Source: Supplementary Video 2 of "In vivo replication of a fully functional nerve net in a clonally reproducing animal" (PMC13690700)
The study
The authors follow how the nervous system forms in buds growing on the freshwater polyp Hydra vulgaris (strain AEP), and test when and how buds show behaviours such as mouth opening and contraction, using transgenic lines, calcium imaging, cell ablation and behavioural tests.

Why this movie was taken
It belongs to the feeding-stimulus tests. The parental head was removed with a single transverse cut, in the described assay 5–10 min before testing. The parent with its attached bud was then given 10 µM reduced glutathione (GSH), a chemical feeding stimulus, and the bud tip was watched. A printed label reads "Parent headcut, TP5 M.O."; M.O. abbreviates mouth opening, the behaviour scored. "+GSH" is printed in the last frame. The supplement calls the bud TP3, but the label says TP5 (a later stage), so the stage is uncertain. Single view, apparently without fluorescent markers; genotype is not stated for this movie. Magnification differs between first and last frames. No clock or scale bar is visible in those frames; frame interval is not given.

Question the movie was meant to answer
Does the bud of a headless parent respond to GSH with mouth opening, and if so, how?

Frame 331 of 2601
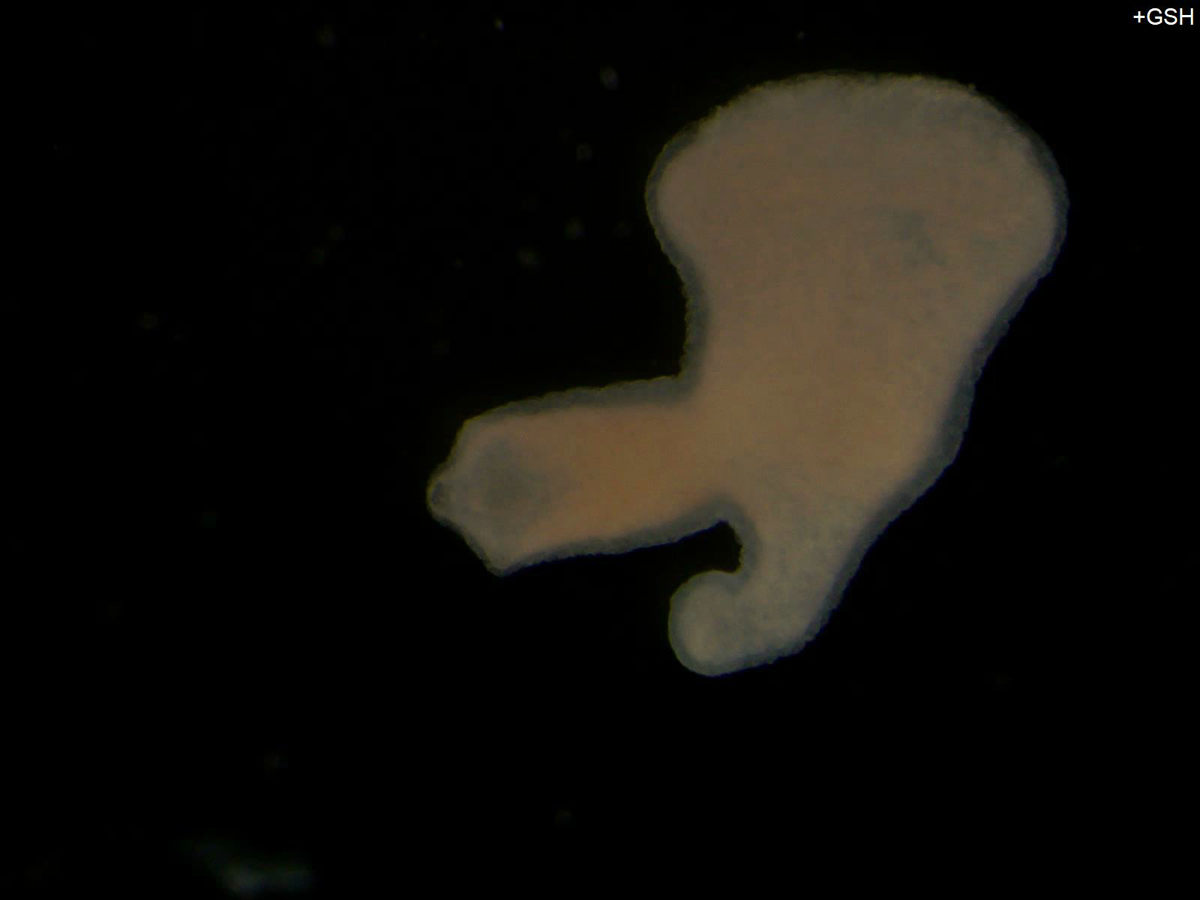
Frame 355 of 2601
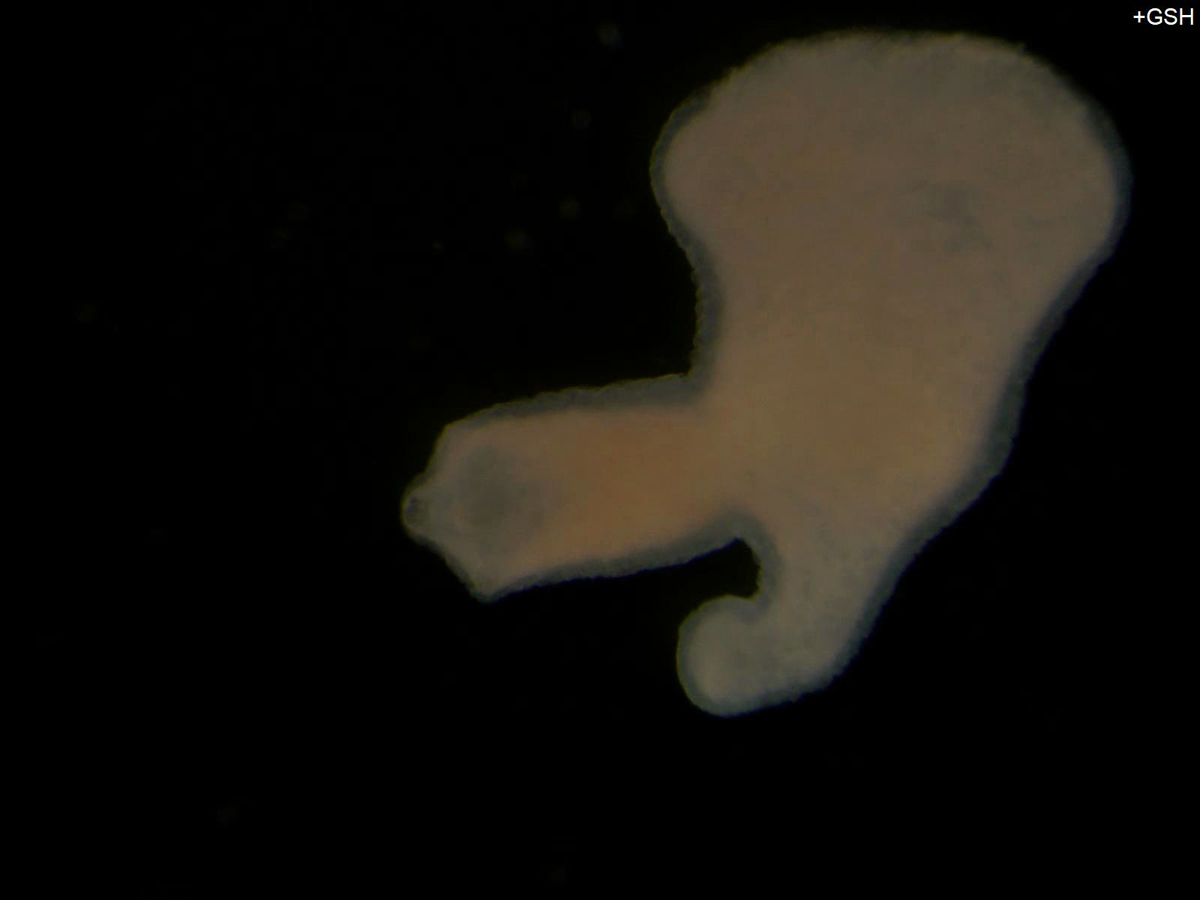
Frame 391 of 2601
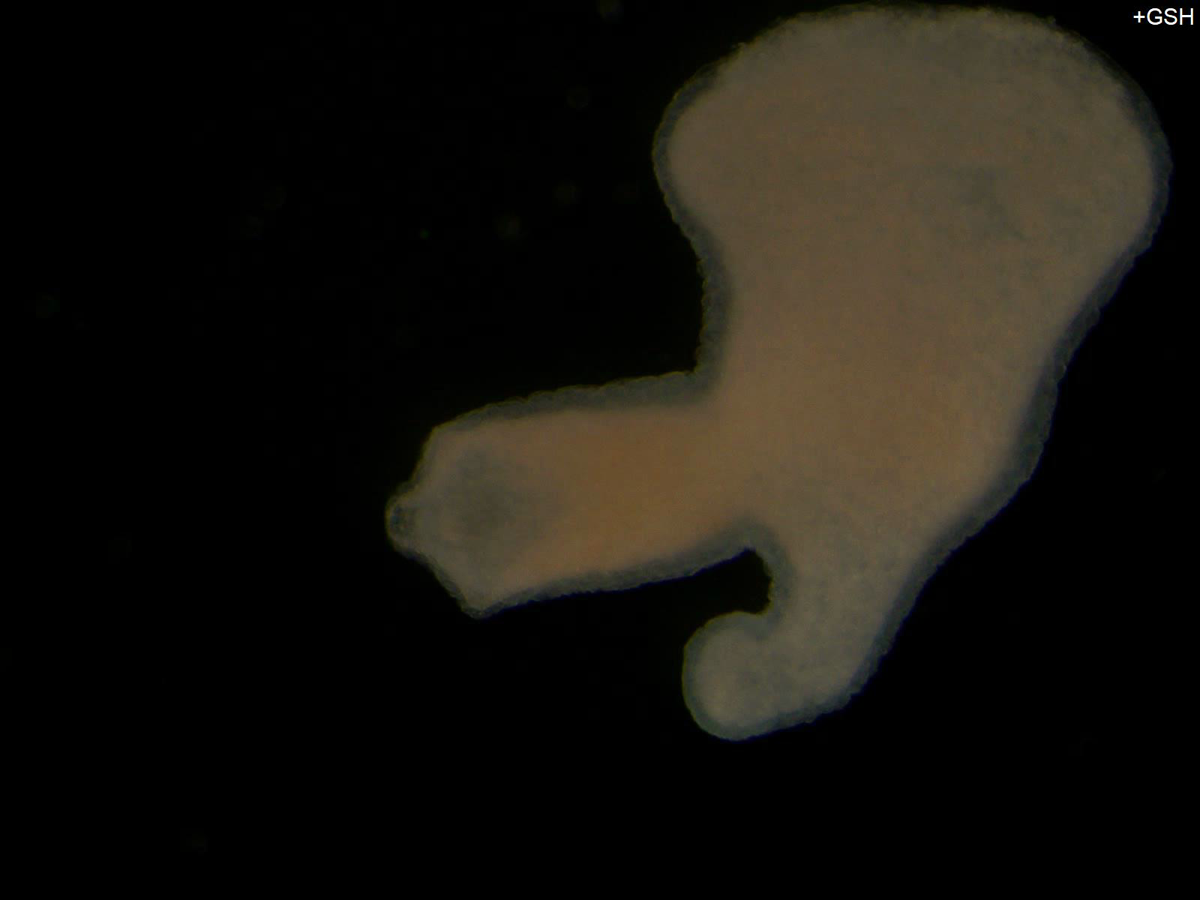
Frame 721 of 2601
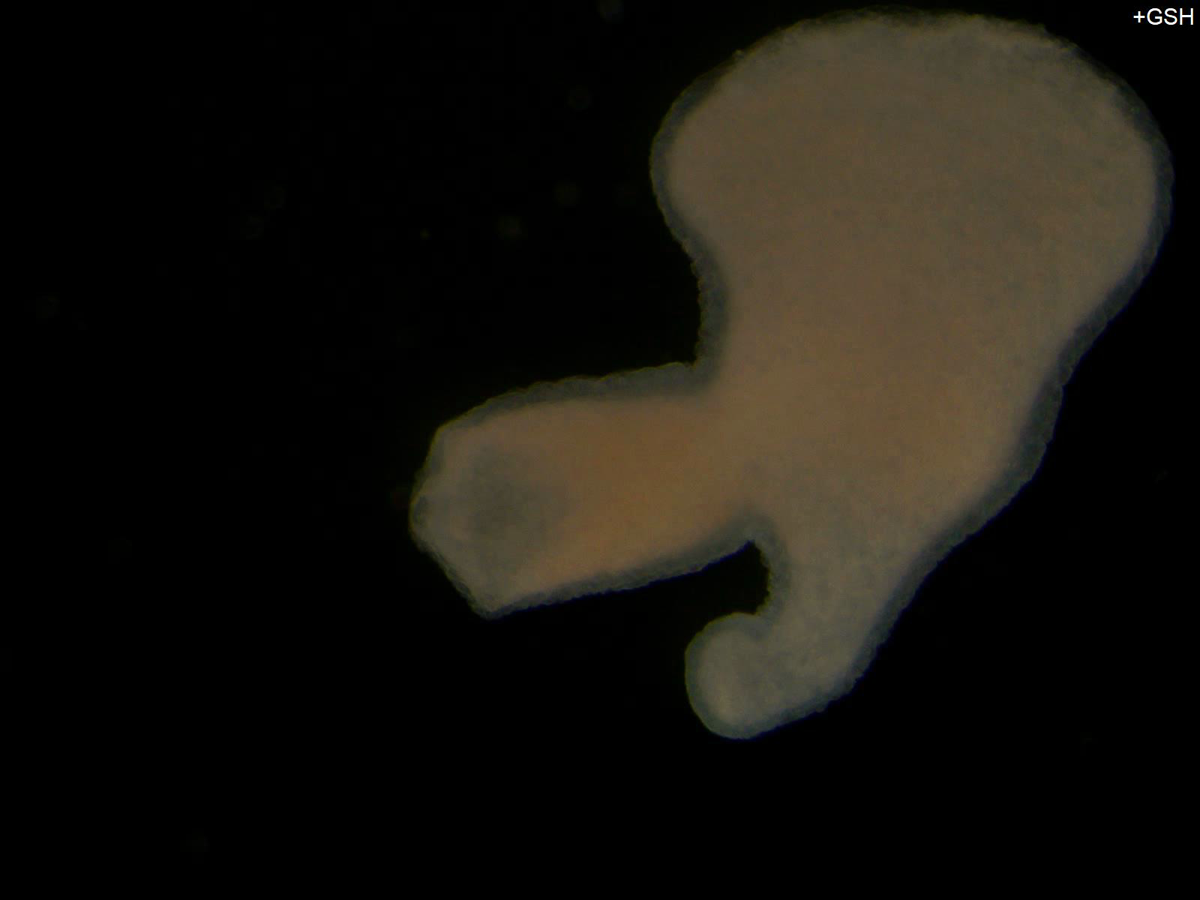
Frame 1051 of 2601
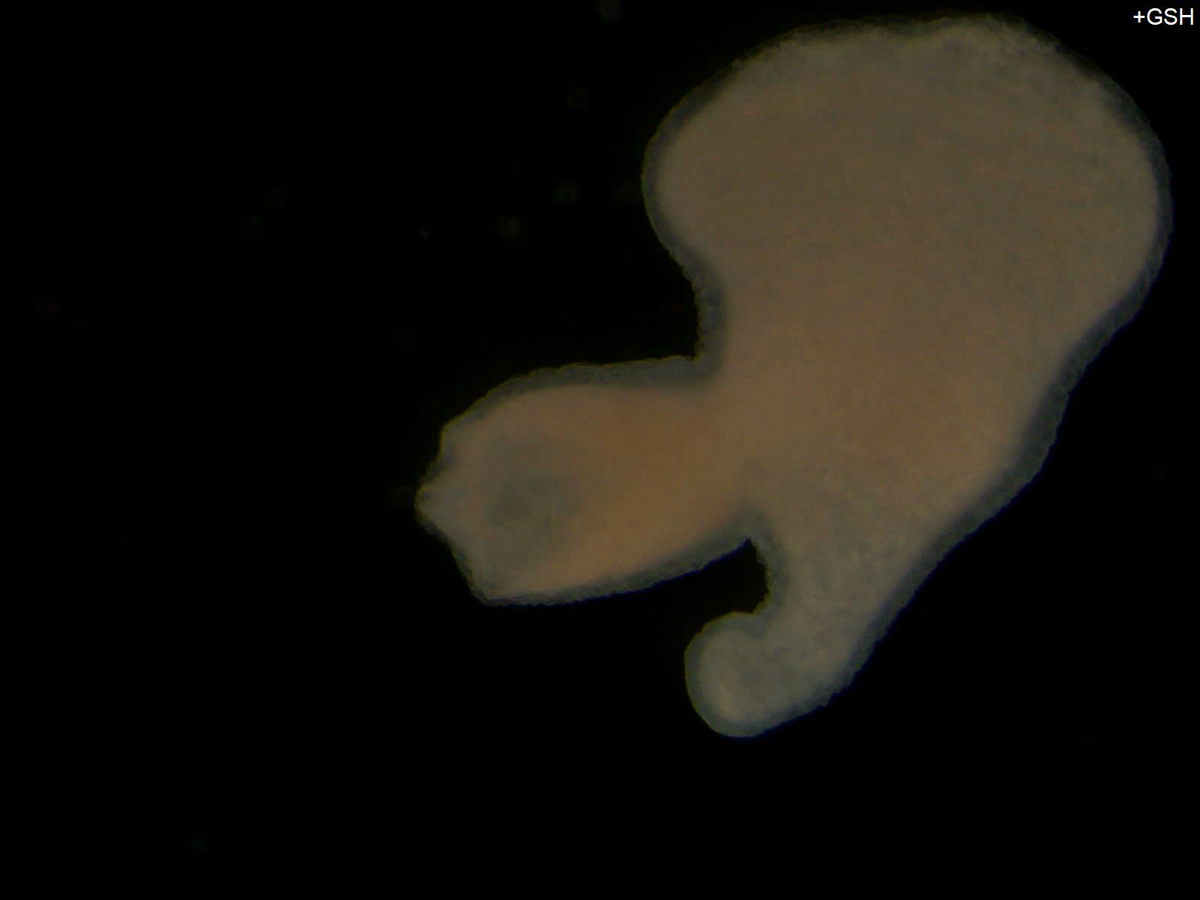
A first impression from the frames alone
The bud's probable mouth opening ends in steps: one abrupt partial closure, two rebounds, then loss, with glutathione still labelled present. The cap holds near its darkest to about frame 541, narrows abruptly by about 556, deepens again near 630-645 and 951-1006, and is gone by about 1100. Passive elastic recoil or steady washout should give one smooth decline. A step followed by re-openings suggests an active state that is released and partly re-engaged. Possible causes are an immature circuit firing intermittently, receptor desensitization, or muscle processes releasing in groups. Neural control is a guess, and a small stimulus drift or gut-fluid pulses could also produce rebounds.

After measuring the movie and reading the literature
Bud's mouth bump withdraws in jerks
In the one Hydra bud filmed on a headless parent, the mouth bump raised by a feeding chemical withdrew unevenly with one clear local jump, but neither of the two reported re-openings (0 of 2) could be cleanly confirmed and the cause was not tested.

First, the limits. This is one bud in one movie, without neural signal, clock, second dose or matched control. The tests that would identify a cause cannot be run on these files.

A Hydra bud raises the tip of its hypostome into a translucent cap when glutathione is added. Here the cap is well developed by about frames 281-316 and then withdraws over roughly 700 frames while the bud shortens and widens.

The abrupt step is real (1 of 1). After a plateau at 516-541 the tip drops back 3.6 px between 546 and 551 and about 8 px by 571; dark-cap area falls 17-32% depending on threshold. The jump is about nine times the usual change and survives every edge threshold tried. Bud sides, parent and foot do not jump and focus is steady. A cruder cap measure missed it. Smaller steps occur at 446-451, 656-661 and 716-721.

Neither rebound is cleanly confirmed (0 of 2). At about 630-645 the cap broadens 9-15% at loose thresholds, or about 20% with another mask, but not at strict ones; it is no darker, and the tip regains about 1 px. At 951-1006 the image is recovering from defocus worst near 941, with parent and foot outlines shifting too. Yet once sharpness returned the cap was larger at most thresholds and the tip about 4 px further out than before the defocus, so a modest real re-protrusion remains about as likely as a focus or tilt effect.

The single bud with an intact parent withdrew without comparable jumps (0 of 1; at most 0.87 px per interval), at the one threshold that tracked cleanly. Stage, view and animal differ, so this does not show an effect of decapitation.

The claim that passive recoil must be smooth does not follow: tissue under declining tension can slip. The authors' reply says opening is distributed muscle contraction and closing is relaxation. Uneven relaxation is my preferred reading, at about even odds. Intermittent neural drive is possible, as head-cut TP5 buds show scattered N4 and N6 activity, but is untested here.

The source reports whether and when buds open; I found no closing kinetics in the passages, legends, Figs S5 and S6 or supplement read. The Fig. 3 image was not available. The nearest paper opened describes recurrent local stretching at the future mouth of regenerating Hydra; the key paper on mouth dynamics could not be opened.

Kept: uneven withdrawal with one clear local step, in one bud.

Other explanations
1. Intermittent neural drive (about 20%, untested). For: head-cut TP5 buds show scattered N4 and burst-like N6 activity after GSH in Figs S5C and S6A. Against: no neural signal or time base in this movie; the re-engagement it predicts is 0 of 2 cleanly confirmed.
2. Pressure or fluid release through the mouth (about 10%). For: sudden flattening of a translucent dome at 546-561. Against: no expelled material at raised gain, though clear fluid would not show and the background is compressed.
3. Tip tilt or rotation as the main cause of the first step (about 10%). For: the cap changes from strip to oval and moves up at about 721-761, so tilt happens. Against for 546: tip position, width and dark area change together, which does not fully exclude tilt.
4. Receptor desensitisation, GSH dilution or other (about 10%). Predicts decline, not steps; no second dose.
5. Focus change, stage bump, dropped frames or edit. Rejected for 546-551. For rebound 2, focus or tilt as the main contributor is about even with a modest real re-protrusion: edges shifted globally, yet the cap was larger than before once sharpness returned.

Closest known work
Nearest paper opened: PMC11925399 (Mechanical strain focusing in regenerating Hydra; passages). Same: repeated transient local stretching at the mouth-forming site, rupture holes resealing within about 10 min, likened to adult mouth opening and attributed to ectodermal fibre contraction. Differs: regenerating fragments, no GSH, no bud, no stepwise withdrawal after a feeding response. Left as new: a description of uneven withdrawal after GSH in one bud on a headless parent.
PMC13690700 (source; passages): same assay and movie; whether and when the bud opens, not how it closes.
Not available: Carter et al. 2016, PMC4788721, the likeliest place for closing kinetics; Wang et al. 2019, PMC6818176. Giez et al. 2023 and 2024 and Goel et al. 2024 are known only through the reply in a check. PMC7452734 was seen only as a search abstract. Absence from print is therefore not established.

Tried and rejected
Whole-field phase correlation gave shifts below 0.3 px but may lock to fixed pattern or compression, so tissue edges were used. The absolute dark-pixel cap measure mixed in the rim and did not show the step. Integer tip position gave frozen-looking plateaus, raising a codec worry; sub-pixel edges still show the step. The protrusion measure relative to the flank was too noisy and was not used. Video 1 tracking at thresholds 14-16 jittered, and its cap-area traces with a moving reference rise late for reasons not separated from the reference, so were not used. No zero-difference neighbours among decoded frames. Frame-difference alternation every 10 frames looks like codec periodicity. Two scripts failed and were replaced by checks. Absolute time could not be recovered.

